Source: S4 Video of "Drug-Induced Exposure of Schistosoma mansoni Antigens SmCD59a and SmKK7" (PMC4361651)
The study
The authors grow larvae (schistosomula) of the parasitic blood fluke S. mansoni in culture with human blood mononuclear cells, human serum and whole blood. They add praziquantel, artemether or oxamniquine at different larval ages, follow shape, gut development and movement by microscopy, and separately test whether antibodies can reach two parasite antigens.

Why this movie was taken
It belongs to a set of clips, one per drug plus a solvent control (0.1% DMSO), showing larvae treated late in culture. Here 10 µM oxamniquine was added at day 14 after transformation from cercariae, and the larvae were filmed at day 21. It is a single-panel microscope view; no fluorescent marker is described for this clip, and the paper does not explain the colours. No clock or scale bar is printed, and the frame interval is not stated. The clip shows larvae already exposed to the drug, not the moment it was added.

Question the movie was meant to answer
What do the larvae look like after this treatment, and do they move?

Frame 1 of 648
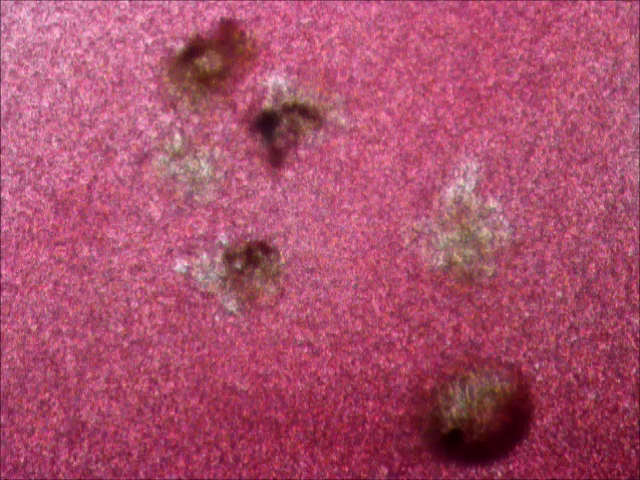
Young blood flukes lie in a dense granular layer that is probably settled red cells from the added blood, the food they need at this age. In other work, schistosomula swallow red cells, digest the haemoglobin with gut proteases and store the leftover haem as dark haemozoin. Circular and longitudinal muscle under a syncytial tegument lets a healthy larva stretch and shorten, so shape, gut pigment and movement together report on tegument, feeding and neuromuscular function. Oxamniquine is known to be a prodrug that a schistosome sulfotransferase converts into a reactive form that alkylates DNA and other macromolecules, so harm should build up over days. The clip asks what remains after seven days of exposure.

The probable larvae are compact, rounded or irregular, and none shows a clear elongated body. Several hold dark brown material, which would fit haemozoin from earlier feeding, although body thickness and defocus also darken them and no paired gut branches can be made out. Pale granular clumps sit against some bodies and also lie alone; they could be clustered mononuclear cells, shed material or pale larvae. The compact shapes could be damage or simply contraction, and one frame cannot show whether any larva still moves.

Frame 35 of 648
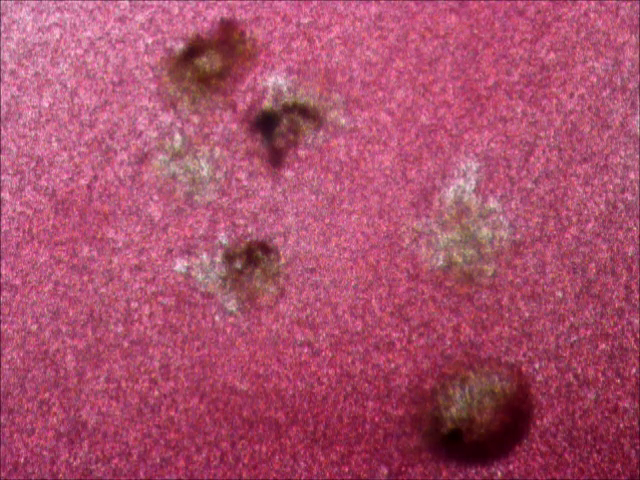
The larvae show no muscle activity over this stretch: every dark body keeps its outline, position and internal pigment pattern, and none stretches, shortens or bends. The red cells probably surrounding them also give no sign of being pushed aside, as they might be if a worm were working its body against them. The pale clumps hold their shape too, which fits loose or adhering material but does not rule out an inactive larva.

This stillness makes a passing contraction somewhat less likely as the reason for the compact shapes, since a larva in mid-contraction would be expected to relax again. It cannot yet separate death from paralysis or a pause: the frame interval is unknown, so these 34 frames may cover only a second or two, and slow gut or body-wall movements could be missed in bodies this dark and blurred.

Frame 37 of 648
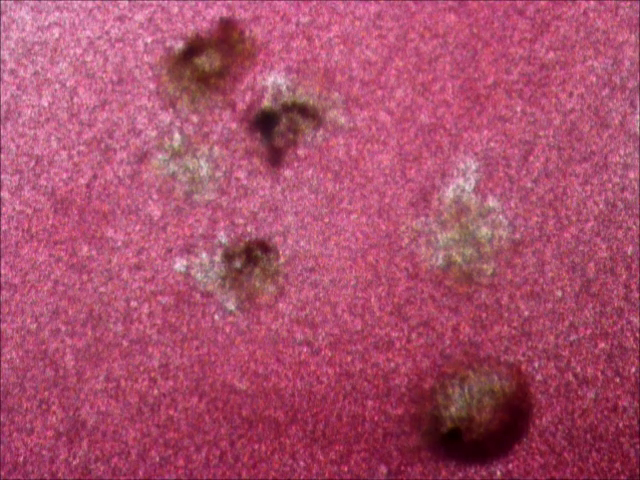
The larvae remain motionless: over these two frames no body stretches, shortens or bends, and the dark material inside each keeps its arrangement. The lobed body with the tapered end, whose projection would readily reveal a twitch, holds the same outline, and the pale clumps against it and its neighbours stay in place.

This adds little to the case for paralysis or death, because two frames are probably far shorter than one cycle of body-wall contraction and relaxation, so even a live, slow larva could look like this. The fine texture of the whole view does change abruptly here, but larvae and surrounding layer shift together by a hair, so this is a step in the recording and not a worm pushing against red cells. Whether oxamniquine has stopped the muscle or killed the larvae is still open.

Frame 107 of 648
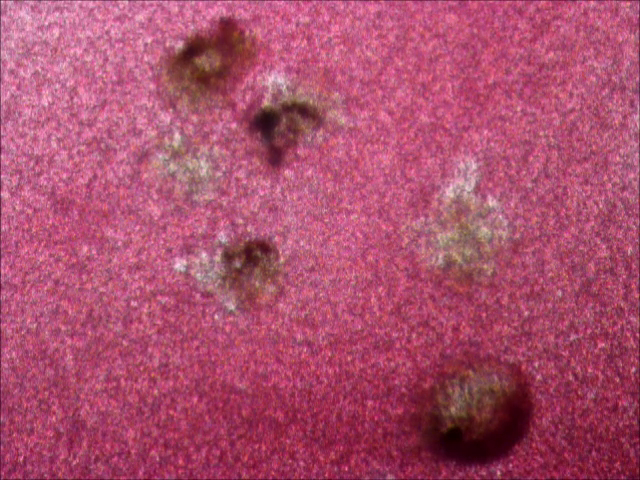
The dark larvae still do no visible muscular work: through these 70 frames none lengthens, shortens or bends, and the brown material inside them is not shifted, as it might be if the gut or body wall were squeezing it. The large pale clump standing alone also keeps its lobes and narrow tip, so nothing yet marks it as a working larva and not clustered blood cells or shed material. The one new feature is a faint pale patch at the edge of the field below the large rounded larva; too little is in view to say whether it is material or part of a worm.

Stillness across the four dark bodies, now for about a sixth of the clip, makes a chance pause in all of them less likely and a shared loss of movement more likely. That would fit the slow, cumulative damage expected from activated oxamniquine, but this clip alone cannot assign the cause. A slow contraction or a brief twitch that fully relaxed could still be missed, and paralysis and death would look the same here.

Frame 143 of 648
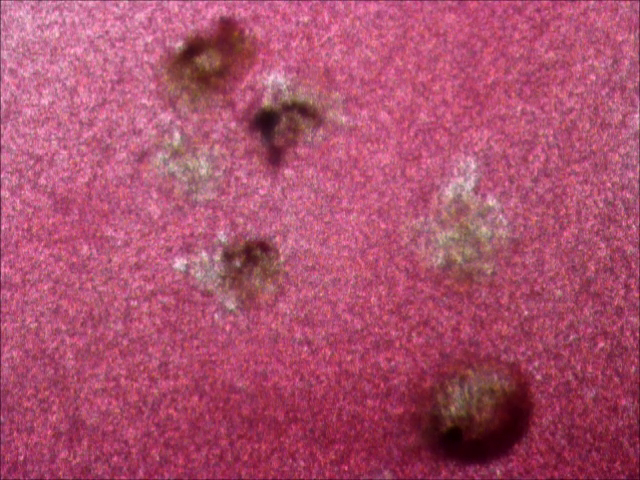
The larvae stay inactive: over these 36 frames no dark body stretches, shortens or bends, and the brown material, possibly haemozoin, keeps its pattern inside each one. The tapered end of the lobed body and the margin of the large rounded one, where a body-wall contraction should show first, hold their outlines throughout. The lone pale clump also keeps its lobes and tip; its slightly softer detail is image softening, not cells dispersing or a larva breaking up.

The stillness now spans more than a fifth of the clip, which modestly strengthens the case for a lasting loss of muscle activity over a shared pause. After a week with oxamniquine, that would fit accumulated macromolecular damage, but the frames show only its possible outcome, not the mechanism. Paralysis and death remain indistinguishable, and very slow or small movements could still be hidden in these blurred bodies.

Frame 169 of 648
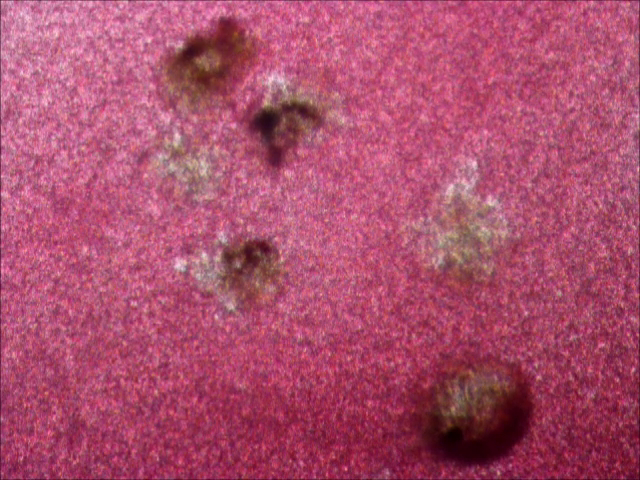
The lone pale clump makes the first movement that can be told from noise: late in this interval its narrow tip abruptly thins and dims, losing about an eighth of its pale area within a couple of frames, while the side lobe next to it brightens. A fast shortening of the tip would fit a contraction, so the clump may be, or may cover, a living larva. A host cell rearranging, a pull from something beneath, or a local tilt out of focus could look similar.

The four dark larvae do not join in. None stretches, shortens or bends, and the brown material, possibly haemozoin, stays fixed in each, giving no sign of gut contents being churned. They are not visibly breaking apart or spilling pigment either, so any structural damage from the week with oxamniquine was probably done before filming. Their stability cannot tell a dead larva from a paralysed one, but loss of movement may not be complete in this field.

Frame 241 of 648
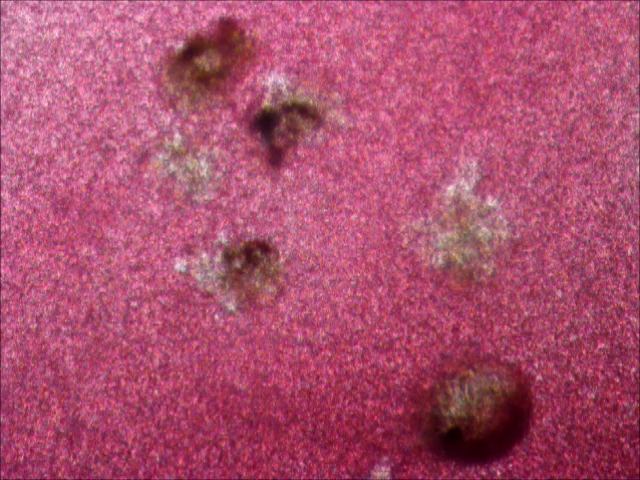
Movement is now confined to pale material while the dark larvae stay inactive. The lone clump's narrow tip partly fills out again, then thins abruptly a second time near the middle of the interval, losing about a seventh of its area before starting to recover. Fast shortening followed by slow refilling resembles contraction and relaxation of muscle more than drift, so a weakly living larva in the clump becomes a reasonable guess, though not an identification.

At the edge of the field below the large rounded larva, the pale fragment pushes clearly into view, most of its advance falling within about 30 frames, and its visible area roughly triples. It could be loose cells or shed material drifting passively, or the end of a larva extending; too little is in view to choose.

The four dark bodies neither stretch, shorten nor bend, and their brown material, possibly haemozoin, stays fixed. Because changes this small are detectable in their neighbours, the stillness of these four, now for over a third of the clip, is more convincing. Paralysis and death remain equally possible for them.

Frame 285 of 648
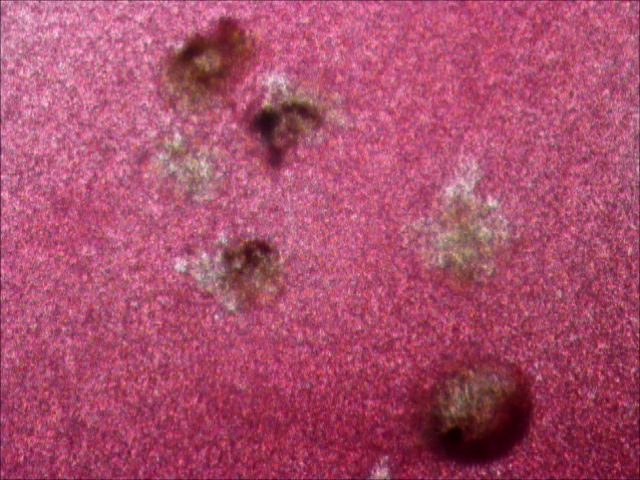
The lone pale clump's tip slowly regains area over the second half of this interval without another abrupt loss. Such gradual refilling would fit relaxation after the earlier shortening, or slow settling of loose strands. Its body and side lobe stay where they were.

The small pale fragment below the large rounded larva comes only slightly further into view, with a more pointed end, and does not draw back. A one-way shift that is now slowing fits passive drift of loose cells or shed material, but most of the fragment is hidden, so a slowly extending larva is not excluded.

The dark larvae remain without visible muscle activity: no body stretches, shortens or bends, and the brown material, possibly haemozoin, stays where it was in each one. Their inactivity now spans about 44% of the clip, consistent with lasting loss of motor function after oxamniquine, though not with death specifically.

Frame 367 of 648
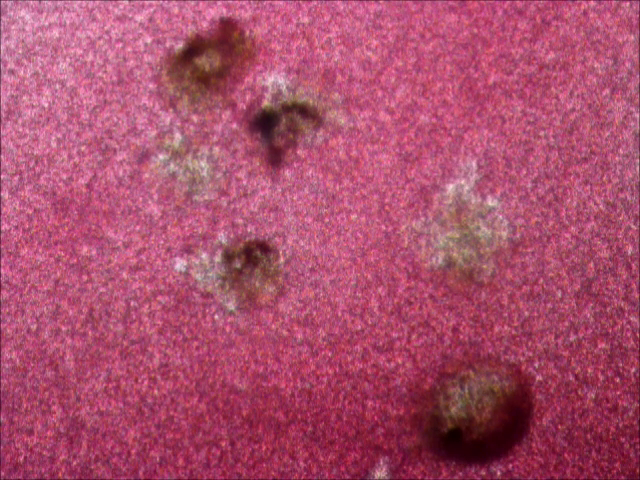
The lone pale clump's narrow tip shortens again: it reaches nearly its full size late in the interval, then thins abruptly in the last few frames, losing about a fifth of its area while the adjoining side lobe brightens. Repeating the same fast loss in the same place makes a chance disturbance less likely and a weak, recurring contraction more likely. The clump could therefore be a damaged larva with some muscle still working, although its identity cannot be settled from its granular outline.

The pale fragment below the large rounded larva neither advances further nor draws back. After its earlier entry it may have come to rest, or be a larva that has paused; it shows none of the repeated extension expected of a crawling schistosomula.

The four dark bodies do not stretch, shorten or bend, and the brown material, possibly haemozoin, keeps its pattern in each. Their inactivity now covers more than half the clip, which fits lasting motor loss after a week with oxamniquine. Stillness alone still cannot separate paralysis from death.

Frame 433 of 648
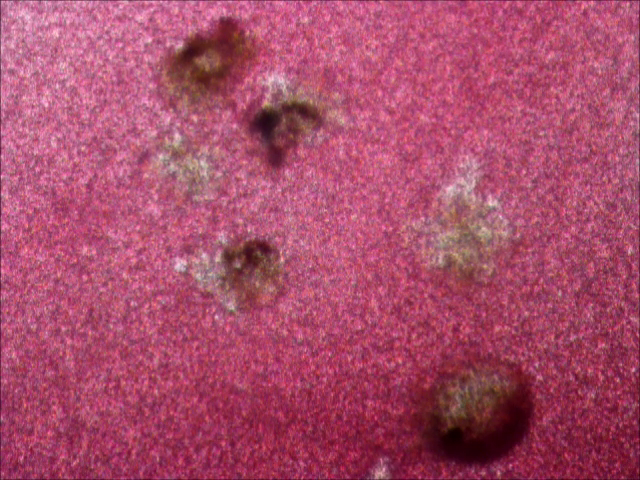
The lone pale clump's tip recovers: it is thinnest just after the interval opens, then broadens and brightens steadily until it has almost regained its earlier size by the end. A fast loss followed by a recovery over about 60 frames is what a brief contraction and slow relaxation would look like, so some contractile tissue is probably still alive there. Rearranging host cells or a local focus change remain possible. The pale fragment below the large rounded larva stays put.

The dark larvae still produce no visible body-wall or gut movement: each keeps its outline, and the brown material, possibly haemozoin, keeps its place. With their inactivity covering about two thirds of the clip and none relaxing into an elongated form, their compact shapes look more like a fixed state than a passing contraction. After a week with oxamniquine, that fits lasting motor loss, probably from accumulated damage, but it could equally come from sustained contracture in living larvae or from death. Very slow movement also remains possible, because the real time covered is unknown.

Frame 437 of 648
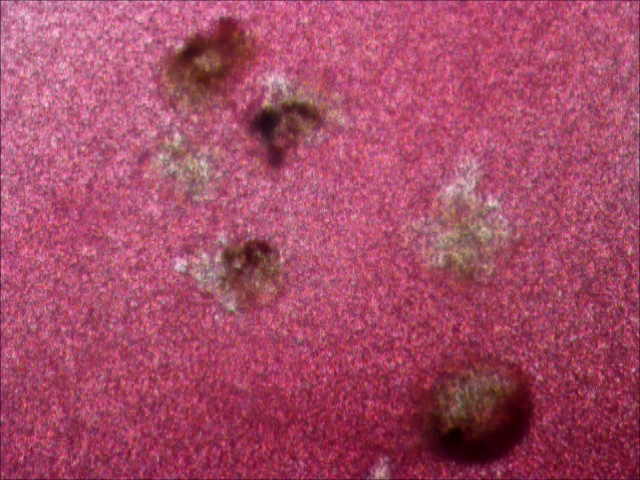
The dark larvae did not visibly change: over these four frames no body stretches, shortens or bends, and the large rounded larva keeps both its margin and the dark spot near its edge, where even a small body-wall squeeze should show. The lone pale clump keeps its lobes and its recovered tip, so no new shortening begins here.

So short a stretch, probably well under one cycle of contraction and relaxation, mainly rules out a fast twitch just here and adds almost nothing to the earlier, longer spans of stillness. For the four dark bodies the picture still fits lasting motor loss after a week with oxamniquine, with paralysis, sustained contracture and death all open; the clump may retain weak contraction.

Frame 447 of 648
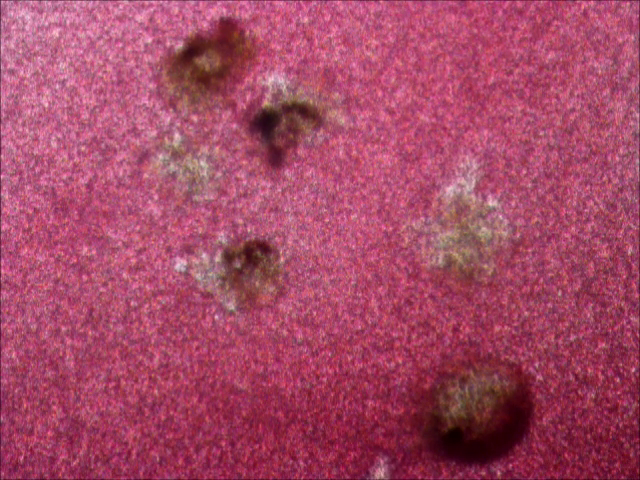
The dark larvae did not visibly change: over these ten frames none stretches, shortens or bends, and the brown material, possibly haemozoin, keeps its place in each. The small larva with pale material against one side is a useful check, because its loosely projecting tip and the tiny speck beside it should be jostled by even a weak body-wall squeeze, yet both hold their positions. Whether that material is clustered blood cells, shed tegument or part of the larva, nothing is moving it.

The pale fragment below the large rounded larva brightens and becomes slightly fuller, a change too small to show whether it drifts, shifts in focus or extends. So short a stretch argues only against a quick twitch of the dark larvae here; it leaves the picture of their lasting motor loss after a week with oxamniquine unchanged and cannot separate paralysis, sustained contracture and death.

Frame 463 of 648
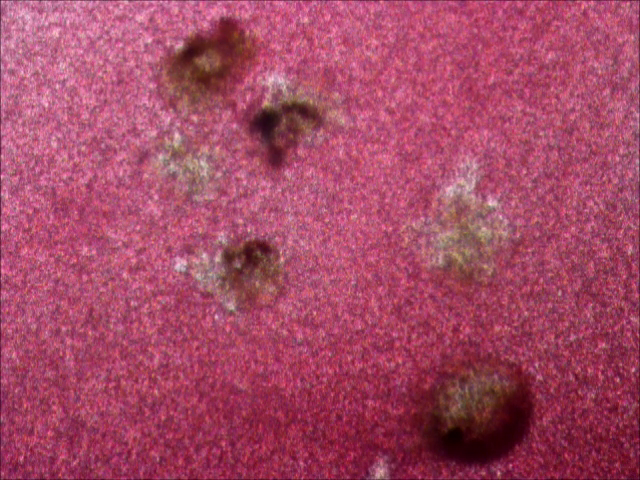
The dark larvae did not visibly change: over these 16 frames none stretches, shortens or bends, and the brown material, possibly haemozoin, is not shifted by any gut or body-wall squeeze. The loose tip and nearby speck beside the small larva with pale material still hold their places, so that check for weak local pulling now covers 26 frames without a response. The lone pale clump's tip also stays broad, with no new shortening.

Inactivity of the dark bodies now spans about 71% of the clip, which still fits lasting motor loss after a week with oxamniquine. This short addition argues only against a quick twitch here. Paralysis, sustained contracture and death remain open, and attributing the stillness to the drug would need the matching solvent-control larvae, which this clip does not show.

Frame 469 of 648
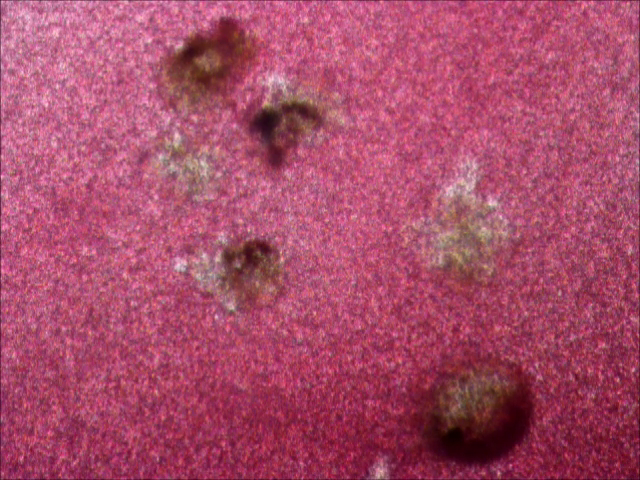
The dark larvae did not visibly change: over these six frames none stretches, shortens or bends, and the brown material, possibly haemozoin, stays in place. The lone pale clump keeps its narrow tip, side lobe and inner strands, so no new shortening of the tip is evident; its small differences in texture are no larger than the flicker between neighbouring frames.

The outlines and pigment of the dark bodies still fit lasting motor loss after a week with oxamniquine. So short a stretch rules out only a quick, visible twitch and leaves paralysis, sustained contracture and death open.

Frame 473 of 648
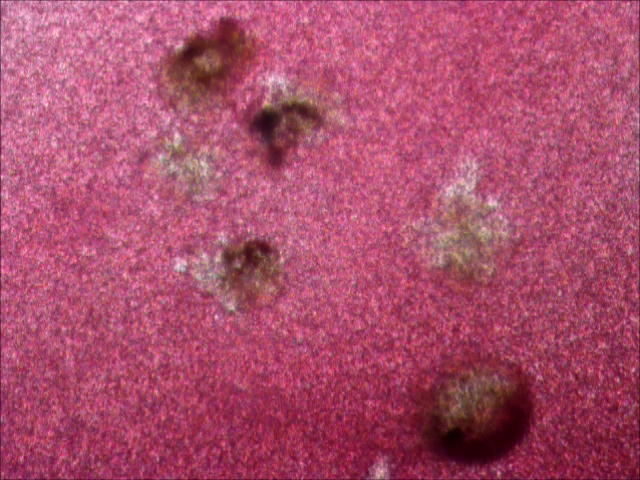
The dark larvae did not visibly change: over these four frames none stretches, shortens or bends, and the brown material, possibly haemozoin, keeps its pattern, including the dark arc across the lobed body, which a squeeze of gut or body wall might be expected to distort. The lone pale clump keeps its narrow tip and side lobe while its fine texture only flickers, so it too shows no contraction here.

So short a stretch argues only against a quick, visible twitch. For the four dark bodies, the case for lasting motor loss after a week with oxamniquine still rests on their unchanged outlines over the whole clip so far, and it cannot separate paralysis, sustained contracture and death.

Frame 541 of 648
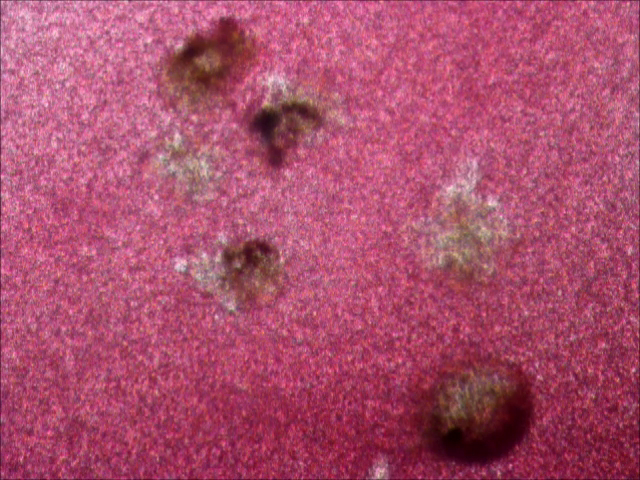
The lone pale clump's narrow tip shortens slightly again: soon after the interval opens it loses a little under a tenth of its area in a few frames and stays reduced to the end. This is weaker than its earlier shortenings but in the same place, so it fits fading or irregular contraction; by itself it would not exclude a small focus change.

The dark larvae did not visibly change: over these 68 frames none stretches, shortens or bends, and the brown material, possibly haemozoin, keeps its place in each. The loose tip and tiny speck beside the small larva with pale material stay where they were, extending that check for weak local pulling to about 100 frames. Neither pale clump loses pieces, so if they are blood-cell clusters, no cells are visibly leaving them.

Inactivity of the dark bodies now spans about 83% of the clip, which makes occasional visible twitches in them less likely. That still fits lasting motor loss after a week with oxamniquine, probably from accumulated damage. Paralysis, sustained contracture and death remain open, as does movement too slow or small to detect.

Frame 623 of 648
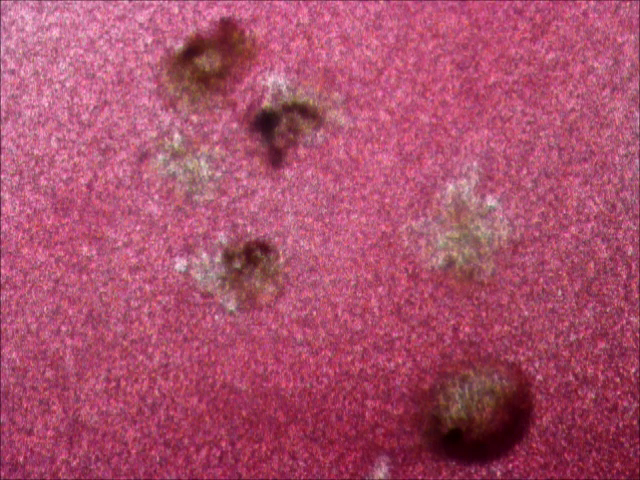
The lone pale clump makes its strongest movement: its narrow tip first fills out to full size, then thins within about four frames to two thirds of its area, leaving only a faint strand, while the adjoining side lobe brightens. The dark larvae and surrounding layer do not change with it, so this is local. A fast shortening after slow refilling, now seen several times, probably reflects contraction in a damaged but living larva, although rearranging host cells or a pull from beneath are not excluded. The pale fragment below the large rounded larva dims and shrinks slightly at the same moment, which could be a twitch of its own, a shared local jolt or brief softening of pale detail.

The four dark bodies do not stretch, shorten or bend over these 82 frames, and the brown material, possibly haemozoin, keeps its pattern in each. With about 96% of the clip covered, they have probably lost motor function, as expected if activated oxamniquine has damaged their macromolecules over the week. Without a viability marker or the matching solvent control in view, the clip cannot separate death from paralysis or sustained contracture, or assign the cause to the drug.

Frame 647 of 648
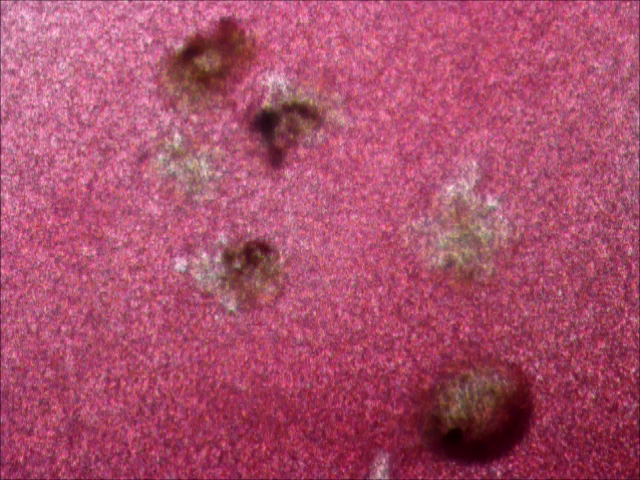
Both pale structures extend again while the dark larvae stay still. The lone clump's narrow tip broadens from its faint strand to about four fifths of its former area, again a slow recovery after a fast shortening. The pale fragment below the large rounded larva reaches about a quarter further into view with a blunter, brighter end, its furthest advance so far. Slow re-extension would fit relaxing muscle in weakened larvae; drift of loose material remains possible for the fragment, most of which is hidden.

The four dark bodies do not stretch, shorten or bend, and the brown material, possibly haemozoin, keeps its pattern. With the clip essentially complete, its question has a bounded answer: after a week with oxamniquine the probable larvae are compact, with no clear elongated body or paired gut; the dark ones show no visible movement, but the pale clump probably retains weak, local contraction. Lasting motor loss is the likeliest reading for the dark bodies, and accumulated alkylation damage could underlie it. Death, paralysis and sustained contracture stay open for them, as does very slow movement. Blaming the drug needs the solvent control, and larval identity remains uncertain for the pale clumps.

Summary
Schistosomula feed on red cells, S. mansoni stores leftover haem as haemozoin (PMC6254801), and body-wall muscle lets healthy larvae stretch and shorten. A schistosome sulfotransferase activates oxamniquine into a product that alkylates DNA and proteins and eventually kills the worm (PMC4618941), so damage could accumulate over the week before filming.

From frame 1, the probable larvae are compact or irregular, several with brown material that may be haemozoin, and none has a clear elongated body or paired gut. Through frame 647 the four dark bodies keep their outlines and pigment patterns, with no visible stretching, bending or breakup.

Two pale structures do move. The large lone clump's narrow tip thins abruptly near frames 161, 215, 367, 479 and 615, by about 7 to 32% of its area, and refills slowly in between. The pale fragment below the large rounded larva is barely present by 107, pushes in mostly between 193 and 221, holds to about 433, becomes slightly fuller, and reaches furthest after 625.

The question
After a week with oxamniquine the larvae look compact, dark or granular, and most do not visibly move: the four dark bodies are still throughout. The exceptions are small. The lone clump's tip shortens fast and recovers slowly, probably weak contraction in a damaged larva, and the fragment may be another larva's end or drifting material. So the field fits severe motor loss, not proven death of every larva. In the study's solvent-control clip at the same age, larvae are elongated, carry a broad, dark, looped gut and reshape strongly within about 36 frames; here the dark bodies show nothing comparable in 647. That contrast supports a drug effect, though the frame intervals of both clips are unstated and each shows one field. Death, paralysis and sustained contracture look alike in the dark bodies, and blur could hide small movements.

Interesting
1. The lone clump's tip shortens repeatedly while its neighbours stay fixed (compare 159 with 163, 365 with 373, 613 with 619). I am fairly sure the change is local and real, less sure it is muscle. In other work, oxamniquine-treated adult worms with only tiny movements and marked damage are scored as moribund, not dead (PMC4618941). Timed, sharper recording with a viability dye would test this.

2. Pale material lies against the lobed larva and one small larva, but is not evident on the large rounded one (frames 1 to 647). Host mononuclear cells might adhere where tegument is damaged, or tegument might be shedding; at a higher dose in a different culture, oxamniquine caused granulation and tegument damage (PMC6375649). Confidence is low. Staining for CD45 and a tegument antigen, with untreated larvae alongside, would separate these.

3. Residual movement is seen only in pale structures, none in dark ones. Dark larvae might be further along in dying, or simply thicker and harder to read; drug activation may also vary between individuals. In the study's praziquantel clip, one pale end of a distorted larva likewise reshapes while its dark parts stay still. Confidence is low. Tracking single larvae from day 14 would test it.

